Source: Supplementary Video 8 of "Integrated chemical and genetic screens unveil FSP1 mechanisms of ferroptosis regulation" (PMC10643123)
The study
The authors use mutagenesis and compound screens to study FSP1, an enzyme that protects cells from ferroptosis (iron-dependent death by lipid peroxidation), and small molecules that may act on FSP1 from different species.

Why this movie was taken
It is one of a set of live recordings of cells carrying FSP1 from human, mouse, rat or chicken, with or without a ferroptosis blocker. Here the cells are Pfa1 mouse embryonic fibroblasts lacking Gpx4 and stably expressing wild-type chicken FSP1. They were pretreated with 0.5 µM liproxstatin-1 (Lip-1, a known ferroptosis inhibitor) for 15 min before recording; after one image, the test compound viFSP1 was added to 10 µM. Single greyscale panel, Nanolive 3D Cell Explorer (a label-free microscope; no fluorescent marker is described), 37 °C, 5% CO2. One image every 5 min; the printed clock (read as h:min) runs from 00:00 to 07:25, 90 frames. A scale bar is drawn but its length is not stated.

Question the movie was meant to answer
How do the shape and state of these cells behave over several hours with viFSP1 when Lip-1 is also present?

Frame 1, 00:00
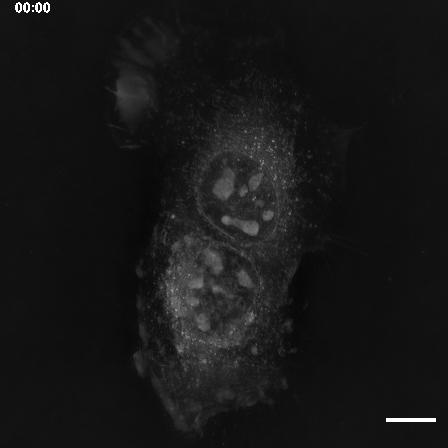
These fibroblasts lack Gpx4, the enzyme that normally reduces lipid hydroperoxides in membranes, so they rely on chicken FSP1 to stay alive. From other work, FSP1 uses NAD(P)H to regenerate the reduced forms of coenzyme Q10 and vitamin K (PMC9402432), which stop lipid radicals before peroxidation spreads through the membranes. viFSP1, tested here as an inhibitor of FSP1 from several species, should remove that protection. Lip-1 should stand in for FSP1, by trapping the radicals directly and perhaps also by inactivating iron in lysosomes (PMC11042398). If the cells stay healthy, any death caused by viFSP1 without Lip-1 would be ferroptotic; death here would suggest another toxicity or insufficient Lip-1.

This image precedes viFSP1, so it is the baseline after Lip-1 alone. Contrast comes from refractive index, which makes dense structures stand out. Two neighbouring cells are flat and well spread, with thin lamellae and fine processes still attached to the substrate. Each nucleus keeps a smooth, continuous envelope around several dense, irregular nucleoli, as expected of cells actively making ribosomes. Organelles crowd the perinuclear cytoplasm, where the small dense granules are probably lipid droplets or lysosomes. Neither cell shows the swelling, ballooning membrane or emptied cytoplasm of ferroptosis. The thick, folded sheet beyond the upper cell is probably its own ruffling lamella, driven forward by actin assembly.

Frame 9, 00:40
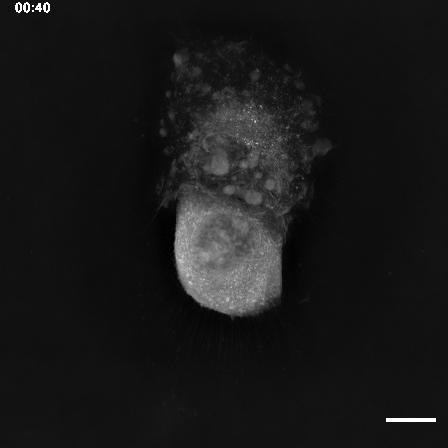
The lower cell is probably entering mitosis rather than dying. Its nucleoli become fewer and rounder, fade by 00:35 and are indistinct at 00:40, as expected when ribosomal transcription stops and chromosomes condense. In the last five minutes it pulls in its edges and rounds into a dense, smooth-edged body, leaving fine retraction fibres on the substrate. In other cells, mitotic rounding combines loosened focal adhesions, a tense actomyosin cortex and osmotic pressure. Rounding alone does not exclude early ferroptosis: in the companion recording without Lip-1, cells first become round and dense, and only later swell and pale. Those cells keep their nucleoli, however, whereas this one loses them, which favours mitosis; only chromosome alignment or division would settle it.

The upper cell stays attached and keeps its nucleoli. Both cells first protrude, the lower one sending out a thick-ended lobe by 00:10. They then contract together, losing about a third of their spread area by 00:15, before the upper one re-extends ruffles. That contraction was therefore reversible and could reflect the compound addition or ordinary motility. The upper margin now carries rounded protrusions, perhaps blebs or folded ruffles.

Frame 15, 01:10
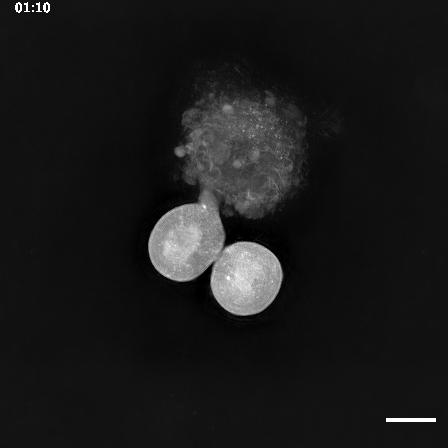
The lower cell has divided, confirming that its rounding was mitotic rather than an early death response. Its nuclear outline is lost by 00:45, and by 00:50 dense chromosomes gather near mid-cell in a plate-like group. Two separated chromosome masses at 01:05 mark anaphase: cohesin has been cleaved and the spindle has pulled the sister chromatids apart. Five minutes later, a contractile actomyosin ring has probably pinched the cell into two round daughters, joined at a narrow contact. One daughter keeps a short stalk to the upper cell, probably residual adhesion. With viFSP1 and Lip-1 present, the spindle, cortex and energy supply therefore still support division on an ordinary timescale.

The upper cell instead withdraws its lamella and becomes compact, with rounded protrusions and curled folds at its margin. Its nucleoli grow fainter, which could mean mitotic entry, stress or a nucleus lifted out of focus. It has not visibly ballooned or emptied, so ferroptosis is not evident.

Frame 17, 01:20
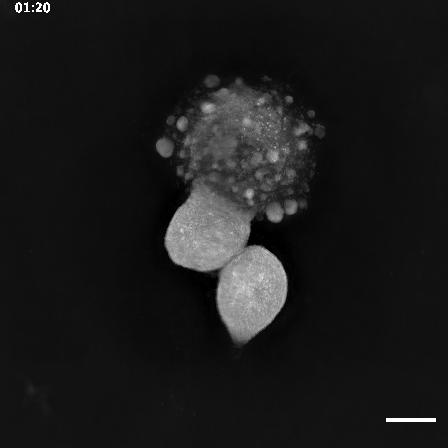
The two daughters are leaving mitosis and starting to spread again. At 01:10 both were still round with a taut, dense rim and a chromosome mass. By 01:20 the rim is less distinct and the masses have blended into granular cytoplasm, probably as chromosomes decondense and nuclei begin to re-form, though no new envelope or nucleoli can be made out. One daughter broadens its attachment to the upper cell; its sister extends a tapered tip away from the division site. In other cells, falling Cdk1 activity restores integrin adhesion and relaxes the mitotic cortex, often first at the poles.

The upper cell now blebs vigorously. Surface folds were still evident at 01:15, with small spheres along one flank; five minutes later discrete spheres cover its surface and margin, some perhaps detached. They look filled rather than clear, suggesting that cortical contraction is pushing out cytoplasm, which is unlike ferroptotic ballooning. Stress, early apoptosis, mitotic entry or an ordinary reversible bout of contraction would all fit, and only recovery or its absence can separate them, so death is not established.

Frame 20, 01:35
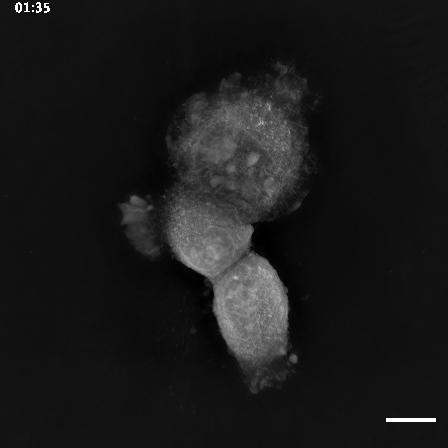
The upper cell retracts its blebs and returns to making ruffles, so its blebbing was reversible, which weakens stress or apoptosis as the cause. Spheres still crowd its surface at 01:25, thin out by 01:30 and are mostly replaced by folded membrane at 01:35. Bleb retraction needs actin and myosin to reassemble under the detached membrane, and ruffling probably reflects renewed Rac/Arp2/3-driven branching, so ATP supply and membrane integrity appear intact. A rounded nuclear outline with a denser body inside, clearest at 01:30, argues against mitotic entry. Its paler cytoplasm probably means flattening, though dilution by swelling is not excluded.

The daughters are progressing into interphase. The lower one extends a thin flank lamella by 01:25, then a ruffled front away from the division site, and elongates. By 01:35 both show faint rounded nuclear outlines with mottled interiors, consistent with re-formed envelopes and perhaps early nucleoli. A ruffled sheet beside the other daughter is probably its new lamella, though its connection is unclear.

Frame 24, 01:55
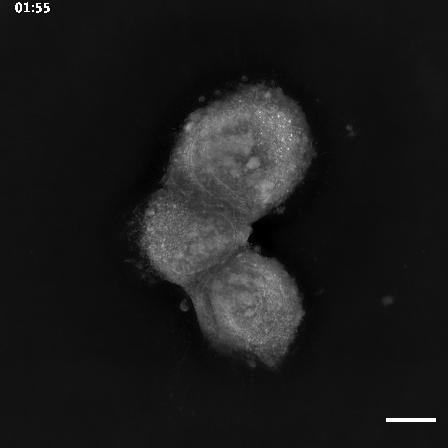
The upper cell goes through a second, reversible round of blebbing. Scattered blebs appear at 01:40, cover it at 01:45, are sparse by 01:50 and leave a mostly smooth margin by 01:55. With the peak near 01:20, this suggests a cycle of cortical contraction and repair, probably RhoA/myosin pressure alternating with Rac-driven ruffling, although two peaks do not establish a rhythm. The cell keeps its dense nucleolar bodies and granular cytoplasm, so this looks unlike terminal ferroptotic ballooning or apoptotic fragmentation. Whether viFSP1 provokes the contractions is unknown without an untreated control.

The daughters keep spreading and become broader and less dense, as expected when rounded cells flatten. The middle daughter advances into the area held by the ruffled sheet, supporting my guess that this was its lamella. Its sister sends out a thin flank sheet by 01:45 and a ruffle by 01:50, then pulls the ruffle back. Curved nuclear outlines around mottled, dense patches suggest nucleoli are reassembling. The sisters stay in close contact; whether a midbody still links them cannot be resolved.

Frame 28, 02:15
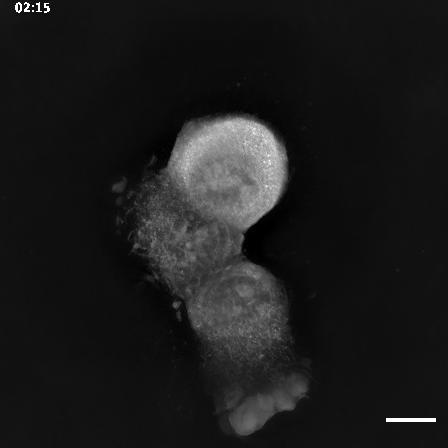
The upper cell rounds up again, this time without lasting blebs, and may be entering mitosis. A few small blebs return at 02:05, then over ten minutes its margin draws in and becomes smooth and taut, while its cytoplasm looks denser, as expected when the cell thickens. The nucleoli, distinct at 02:00, are indistinct by 02:15. This resembles its neighbour at 00:40, so my earlier argument against mitotic entry may hold only for that moment; another contraction is possible, and chromosome alignment would decide.

The daughters move further into interphase. The middle one flattens, revealing thread-like organelles, probably mitochondria, and elongated dense bodies that are probably nucleoli; its paler cytoplasm therefore looks spread rather than emptied. A thick ruffle beside it at 02:05 is gone five minutes later. Its sister, with a clear nucleolus-like body, makes a ruffle at 02:00, withdraws it, then pushes a thin lamella with a thick, folded front away from the division site by 02:15, probably through Rac/Arp2/3-driven actin assembly. Such motility argues against ongoing ferroptosis.

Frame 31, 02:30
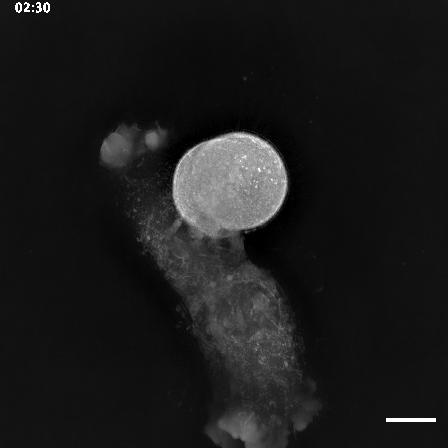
The upper cell has probably entered mitosis, now rounding into a near-sphere with a taut, dense rim. The pale nuclear region around mottled material, visible at 02:15 and faintly at 02:20, can no longer be traced by 02:25, when only a dense mottled patch remains near mid-cell. This fits condensed chromosomes after nuclear envelope breakdown. By 02:30 that patch blends into evenly granular cytoplasm and no metaphase plate is evident, so the stage is unproven. Small dense granules, probably lipid droplets or lysosomes, stay clustered on one side. The smooth rim and dense cytoplasm argue against ferroptotic ballooning.

The daughters flatten further, exposing thread-like, probably mitochondrial networks, and polarise away from each other. The lower one loses its ruffle by 02:25, then raises a new one by 02:30, when rounded folds also appear beyond the middle one, probably at its thin leading lamella. Two dense spots near their boundary at 02:25 could be midbody remnants, but this is a guess.

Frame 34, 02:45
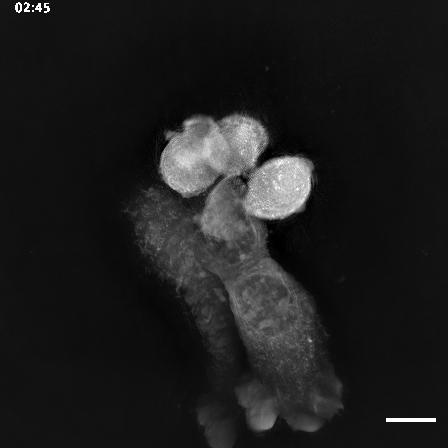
The upper cell divides, confirming my mitotic reading. At 02:35 curved, dense strands near its centre are probably condensed chromosomes. By 02:40 two denser zones sit toward opposite sides with a paler gap between them, the same pattern that marked anaphase in its neighbour at 01:05, so two chromosome sets have probably been pulled apart by a bipolar spindle. Within five minutes a deep cleft separates two main dense bodies. One carries a second rounded lobe, and a paler lobe lies in the gap beside it. The lobes are probably large blebs: when a contractile ring squeezes the middle of a cell, pressure can push weakly held membrane out at the poles. A third daughter remains possible until nuclei re-form. The bodies stay dense rather than ballooning and emptying, so ferroptosis is not evident.

The earlier daughters lose their ruffles by 02:40, then rebuild thick ones by 02:45. The lower one now shows a smooth nuclear outline around several nucleoli, confirming nuclear reassembly, while its sister stretches alongside it. The paler lobe could also belong to one of these cells.

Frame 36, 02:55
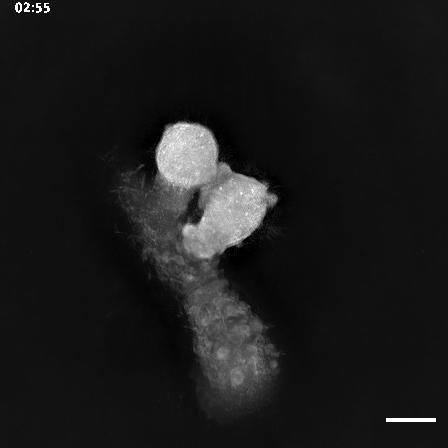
The upper cell's division now looks clearly bipolar. At 02:50 two dense main bodies bulge with lobes, and by 02:55 only two remain: a taut sphere and an elongated partner that still carries protrusions. The extra lobes were probably large cortical blebs drawn back by actomyosin, as blebs often vent pressure during cytokinesis. Fusion of daughters or overlap is still possible, and re-forming nuclei have yet to appear. The elongated daughter is probably beginning to re-adhere. Both stay dense and granular, unlike ferroptotic cells that balloon and empty.

The earlier daughters were still spread at 02:50, with thread-like, probably mitochondrial networks and a clear nucleus in the lower one. Within five minutes they draw in: the middle cell loses its long flank beside its sister and leaves fine fibres, probably retraction fibres, while the lower cell narrows. Its nuclear outline is lost among rounded bodies, perhaps surface blebs or vesicles, though a focus change may contribute. This resembles the earlier reversible contractions; re-spreading would separate it from injury.

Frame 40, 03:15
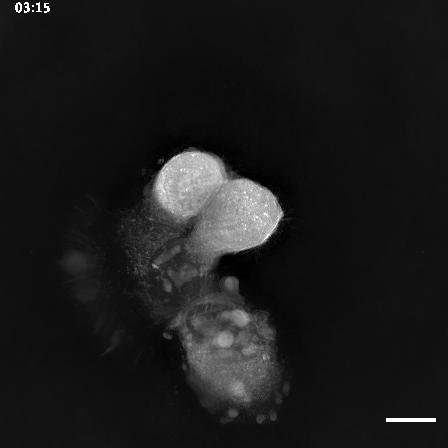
The earlier daughters pass through brief, reversible blebbing, so their contraction at 02:55 was not terminal injury. The lower cell carries blebs at 03:00, loses most of them and lengthens by 03:05, then flattens at 03:10, revealing an intact nuclear envelope around nucleoli. Five minutes later it shortens and blebs again. The middle cell blebs along its flank at 03:05, largely clears it by 03:10, and by 03:15 appears very thin, with ruffles probably marking a wide new lamella. Its paler body still holds dense, probably nucleolar material and granular cytoplasm, so flattening fits better than emptying. Repeated recovery implies a working actomyosin cortex and a sealed membrane, though the trigger remains unknown.

The newer daughters draw in their protrusions and press together along a broad boundary that persists, making fusion unlikely. Both remain dense and rounded, with no clear nuclei yet, so they are spreading later than the first pair; one keeps a tapered tip with fine fibres, probably an adhesion site.

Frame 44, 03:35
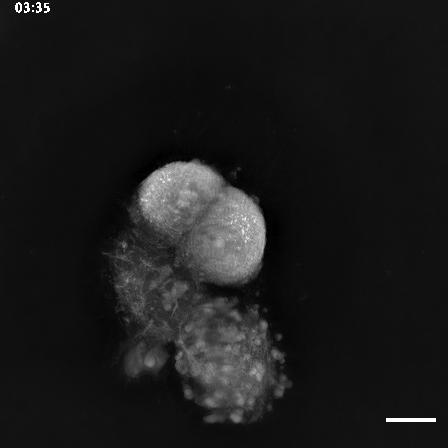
The lower cell is in its longest blebbing bout so far. Blebs multiply by 03:20, cover it by 03:30 and still crowd its surface and margin at 03:35, without the clearing seen after earlier rounds. Cortical contraction, probably RhoA/myosin-driven, may be outpacing repair. The blebs look filled and the cell has not become one clear balloon, so this does not look ferroptotic, but stress or early apoptosis becomes harder to dismiss unless it recovers.

The middle cell withdraws its wide lamella by 03:20 but stays thin, keeping dense nucleolar bodies and thread-like, probably mitochondrial networks, which argues against an emptied cytoplasm. A thick lobe beside it at 03:35 is probably its new ruffle.

The newer daughters are probably rebuilding nuclei: central dense patches, perhaps early nucleoli, emerge within faint rounded outlines, and lipid droplets or lysosomes cluster to one side. Two separate nuclei would support bipolar division. The tapered tip rounds off by 03:20, so its re-adhesion was temporary; both remain thick and pressed together.

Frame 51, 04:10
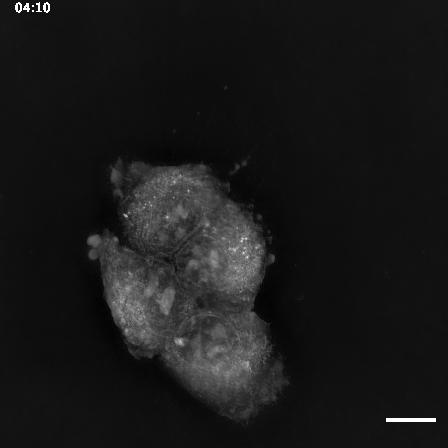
The lower cell recovers, so stress or early apoptosis is now a weaker explanation for its long blebbing bout. Its large blebs thin at 03:40 and mostly clear by 03:45. A second, shorter crop rings its free margin at 03:55–04:00, and by 04:10 it is spread again, with a continuous nuclear envelope around nucleoli and a ruffled edge. The middle cell goes through the same sequence later: at 03:40 it is very thin with a distant thick ruffle, then it retracts, thickens and blebs along its free side from 03:55, leaving only a few blebs at one tip by 04:10. Its large nucleoli persist throughout, so its cytoplasm was stretched thin rather than lost.

The newer daughters finally flatten, most clearly after 04:00, probably as integrin adhesion returns. Separate groups of nucleoli and a persistent boundary support bipolar division. One extends a ruffled lamella; the other broadens toward the lower cell. All four remain intact, consistent with Lip-1 preventing ferroptosis, though viFSP1's effect alone is not tested here.

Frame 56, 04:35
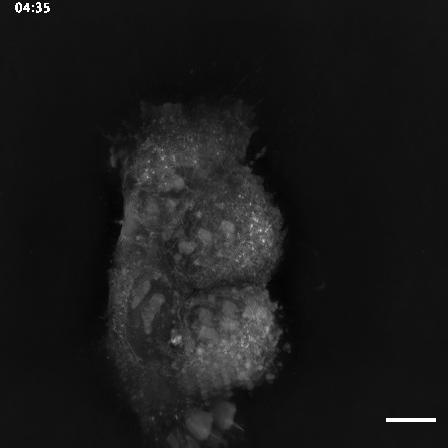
The upper newer daughter and the middle cell polarise in opposite directions, away from the shared contacts, in a burst of protrusion that leaves their bodies much thinner. After modest ruffling, the upper cell throws a long, thin lamella with a thick folded front between 04:25 and 04:30, then pulls much of it back by 04:35. The middle cell fans out at 04:30 and extends past the lower cell, ending in thick ruffles. Contact inhibition of locomotion, with Rac/Arp2/3 activity favoured at free edges, could explain this direction. Flattening exposes the middle cell's large nucleus and elongated nucleoli, so its pallor still reflects spreading.

The other newer daughter and the lower cell bleb together at 04:20 and largely clear within five minutes; both stay thick, and the lower cell blebs mildly again by 04:35. Blebbing is thus not confined to the older cells. Distinct nucleoli in both newer daughters strengthen the case for bipolar division and G1 entry. No cell shows lasting ballooning or emptying.

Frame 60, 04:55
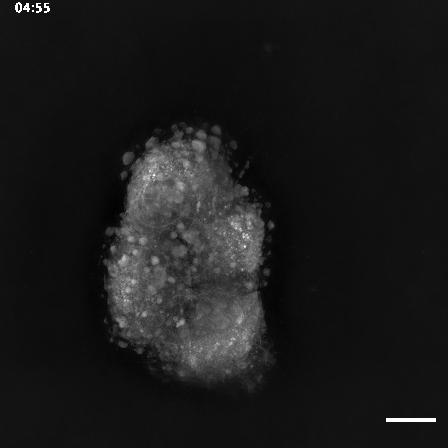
The two cells that had spread thinnest, the upper newer daughter and the middle cell, now draw in, and blebbing spreads across the cluster, whose spread area falls by more than a quarter between 04:35 and 04:55. The middle cell loses its ruffled fan by 04:40, and its nucleus and elongated nucleoli become harder to see as it thickens; by 04:55 filled blebs crowd its body and free margin. The upper newer daughter retracts its lamella more gradually, from one large bleb at 04:40 to a dense crop by 04:55. In other cells, blebs and folds store membrane left over when spread area shrinks, while myosin pressure pushes the membrane off its cortex; both probably act here.

The lower cell runs out of phase. It makes a ruffle at 04:40–04:45, blebs all over at 04:50, then largely clears five minutes later with a thin, frilled edge. That recovery argues against a uniform collapse, although mechanical pulling through shared contacts could spread contraction. The other newer daughter, already thick, carries a few blebs along its margin. The cells stay dense and granular, not ballooned; the others' recovery remains to be seen.

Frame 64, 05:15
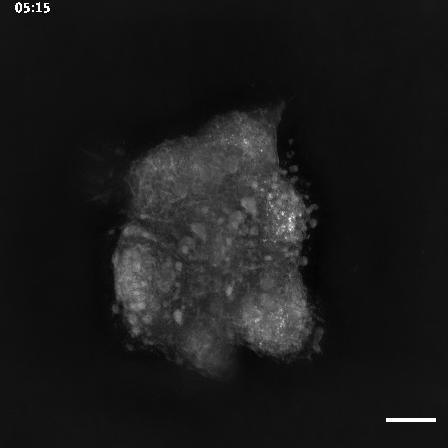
The upper newer daughter and the middle cell recover from the cluster-wide contraction, so it was not a shared collapse toward death. Both still carry many blebs at 05:00. The middle cell clears most of them by 05:05, and the upper cell is largely smooth by 05:10. Myosin can pull blebs back only where a cortex re-forms beneath a sealed membrane. The upper cell then re-spreads within five minutes: it flattens, reveals thread-like, probably mitochondrial, structures and extends a pointed tip, with a faint fringe beyond its other flank that is probably thin lamella. The middle cell stays thick, with a few blebs returning at its lower end.

The lower cell is again out of phase, making a thick ruffle at 05:00, blebbing at 05:05 and mostly clearing by 05:10. A paler lobe now lies beside its dense body, across a notch; it could be this cell's protrusion or the middle cell's. The other newer daughter keeps small blebs, clustered granules and nucleolus-like bodies. No cell balloons or empties.

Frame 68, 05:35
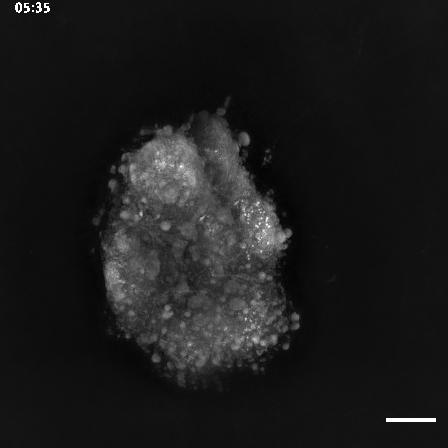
The lower cell now alternates between contraction and recovery with striking regularity. It blebs at 05:20, largely clears by 05:25, shows a thin fringed edge at 05:30, and is covered again at 05:35. With the earlier bouts at 04:20, 04:35 (mild), 04:50 and 05:05, this looks like a cycle of about 15 minutes, although with one image every five minutes a faster cycle, such as 7.5 minutes, could give the same pattern. In other weakly spread fibroblasts, RhoA/myosin activity, sometimes coupled to calcium, can oscillate this way. The paler lobe blebs with the dense body and the notch closes, so it probably belongs to this cell.

The upper newer daughter loses its flattened shape by 05:20, blebs strongly at 05:30, then becomes a dense, rounded body with smaller marginal blebs. A cleft separates this body from a tapered arm that runs from its pointed tip down to the granule-rich daughter. The arm could be the upper cell's own thin lobe, left behind as its body thickened, or its sister's protrusion.

The middle cell smooths by 05:25, with only limited blebbing afterwards. No cell balloons or empties, so the repeated contractions still look non-ferroptotic.

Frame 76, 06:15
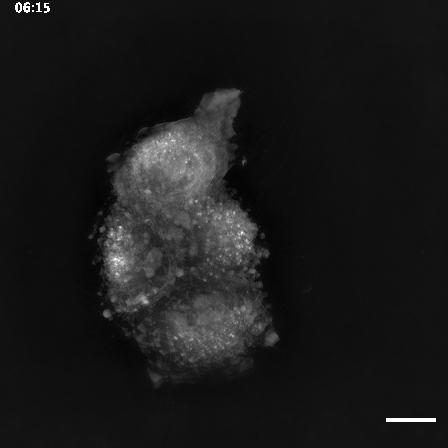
The upper newer daughter recovers from its rounded contraction. It still blebs at 05:50, but by 05:55 its surface is mostly smooth, and despite a few blebs at 06:00 it keeps a dense, nucleolus-like body. That, only about three hours after division, argues against another mitosis. At 06:15 it is broader and slightly less dense, as it begins to flatten.

The arm beside it now looks continuous with this cell as a broad, angular lamella, and the cleft has closed, so the arm was probably this cell's own lobe. The granule-rich sister has become compact, with a notch below the lamella.

The lower cell stays in contraction longer than before, with blebs from 05:35 to 05:50. It clears with a thin fringe at 05:55–06:00, blebs densely at 06:05, still carries blebs at 06:10, then extends ruffled corners by 06:15. Contraction still alternates with repair, but the 15-minute cycle is less regular than it was, because one recovery was missed or fell between images. The middle cell keeps its nucleoli while granules, probably lipid droplets or lysosomes, crowd its outer side. No cell balloons or empties.

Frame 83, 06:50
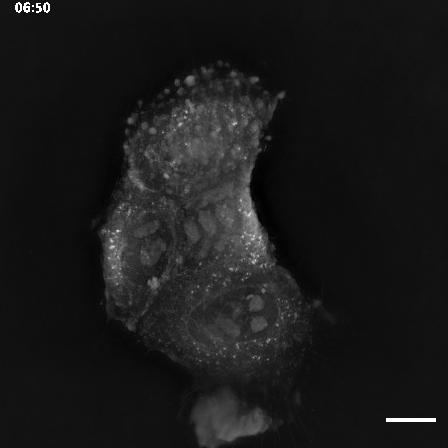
The lower cell now alternates between broad protrusion and retraction, with far less blebbing than before. It throws out a thin lamella with a thick, ruffled front at 06:20–06:25, pulls it back by 06:30, then extends another by 06:45. Within each burst the ruffle shifts around the free margin within five minutes, probably as Rac/Arp2/3-driven assembly moves to a new sector. Flattening reveals a continuous nuclear envelope around several nucleoli.

The granule-rich daughter also spreads, exposing elongated nucleoli. Its rounded, blebbing edge becomes smooth and, by 06:50, forms a concave arc continuous with the upper cell's flank, probably a contractile actin bundle under tension between adhesions. The middle cell loses most of its blebs and displays clear nucleoli.

The upper cell flattens markedly by 06:25 and keeps thin lamellae until 06:40, the angular one among them, then covers its free end with filled blebs; its recovery remains to be seen. No cell balloons or empties, consistent with continued protection by Lip-1.

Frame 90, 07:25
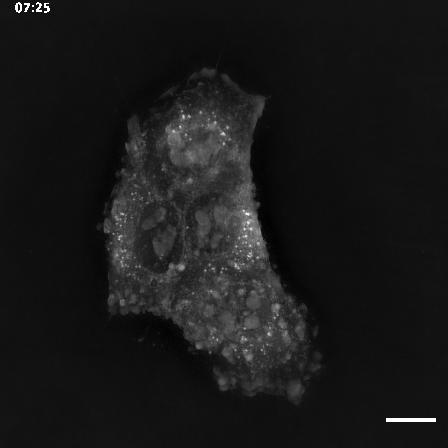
The lower cell ends the recording in another filled-bleb contraction after two more bursts of protrusion. It pulls back its lamella at 06:55, ruffles thickly at 07:00, and fans out again at 07:10–07:15, showing its nuclear envelope and nucleoli. It then retracts and is covered in blebs by 07:25. With the earlier peaks at 06:20–06:25 and 06:45–06:50, its broad lamellae recur about every 25 minutes, perhaps through alternating Rac-driven protrusion and RhoA/myosin contraction.

The upper cell recovers: it blebs again at 07:10, then smooths and spreads thin, angular lamellae by 07:25. The middle cell keeps a clear nuclear envelope around large nucleoli despite blebs along its lower edge, and the granule-rich daughter keeps its nucleoli and taut flank.

Over 7 h 25 min, two cells became four, and none visibly ballooned or emptied. In the companion recording of chicken-FSP1 cells given viFSP1 without Lip-1, a cell also divided, but by this time its daughters had lost their lamellae, rounded up, swollen and paled. The contrast supports Lip-1 covering for inhibited FSP1. The lower cell's last bout is unresolved, and the cause of the blebbing remains unknown.

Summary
These Gpx4-null fibroblasts depend on chicken FSP1 to regenerate the reduced quinones that stop lipid radicals. viFSP1 should remove that defence, leaving Lip-1 to block peroxidation. At 00:00, before viFSP1, two cells are flat, with intact nuclei and distinct nucleoli. Both contract at 00:15; the upper one re-spreads. The lower cell rounds by 00:40, separates its chromosomes at 01:05 and divides by 01:10; its daughters flatten and rebuild nuclei and nucleoli. The upper cell blebs and recovers twice (peaks 01:20–01:25 and 01:45), rounds by 02:30, shows two chromosome zones at 02:40, and becomes two daughters by 02:55. They stay dense at 03:15, flatten around 04:00, and later show separate groups of nucleoli. All four cells then alternate between spreading and contraction with filled blebs, most widespread at 04:55, probably as Rac-driven actin assembly gives way to RhoA/myosin tension. Each completed bout ended in recovery. At 07:25 three cells are mostly spread, while the lower one is blebbing again.

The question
With Lip-1 present, these cells stay intact and motile for more than seven hours after viFSP1, though they bleb and contract repeatedly. Recovery from blebbing (01:20 to 01:55, 04:55 to 05:10) and the nuclei and nucleoli at 07:25 show this best. Division is weaker evidence, because a cell in the companion movie of the same line given viFSP1 without Lip-1 also divides by 02:00. Its daughters then pull back to beaded threads and round up by about 05:00; one that could be followed clearly swells by about a quarter in area between 05:45 and 06:45 while its mean density falls by nearly a third. No cell here rounds, swells and pales in that way. The pair of movies supports ferroptosis protection, except that the lower cell's last bout is unresolved, cells are few, each experiment was done once, and neither movie measures lipid peroxidation, FSP1 inhibition or a vehicle control.

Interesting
First, blebbing is repeated and reversible, roughly every 15 minutes in the lower cell around 04:20–05:35, then less regular. This could be a RhoA/myosin oscillator, or a response to viFSP1, imaging or weak adhesion. Sampled frames of human- and mouse-FSP1 cells given the same two compounds show no such crops of blebs, so viFSP1 plus Lip-1 does not always cause them. I am confident of the reversibility, less of the rhythm: with an image every five minutes, a 7.5-minute cycle would look the same. Vehicle controls, imaging every few seconds with myosin and calcium reporters, and ROCK inhibition would test it.

Second, perinuclear granules grow denser and larger: the brightest class rises from about 30 in two cells early on to about 80–110 in four cells after 06:20, while the total number of detectable granules changes little. They could be growing lipid droplets, or lysosomes, where a tagged Lip-1 analogue accumulates and binds iron in other cells (PMC11042398). Confidence in the change is moderate, since thickness and focus vary; its identity is a guess. Lipid-droplet and lysosome dyes, with each compound alone, would separate these.

Third, the second pair of daughters stayed rounded for about an hour, whereas the first began spreading within 10 minutes. Slower mitotic exit, weak re-adhesion or crowding against the earlier daughters could explain this. The difference is clear, but it rests on two divisions; chromatin and paxillin reporters across many divisions would test it.

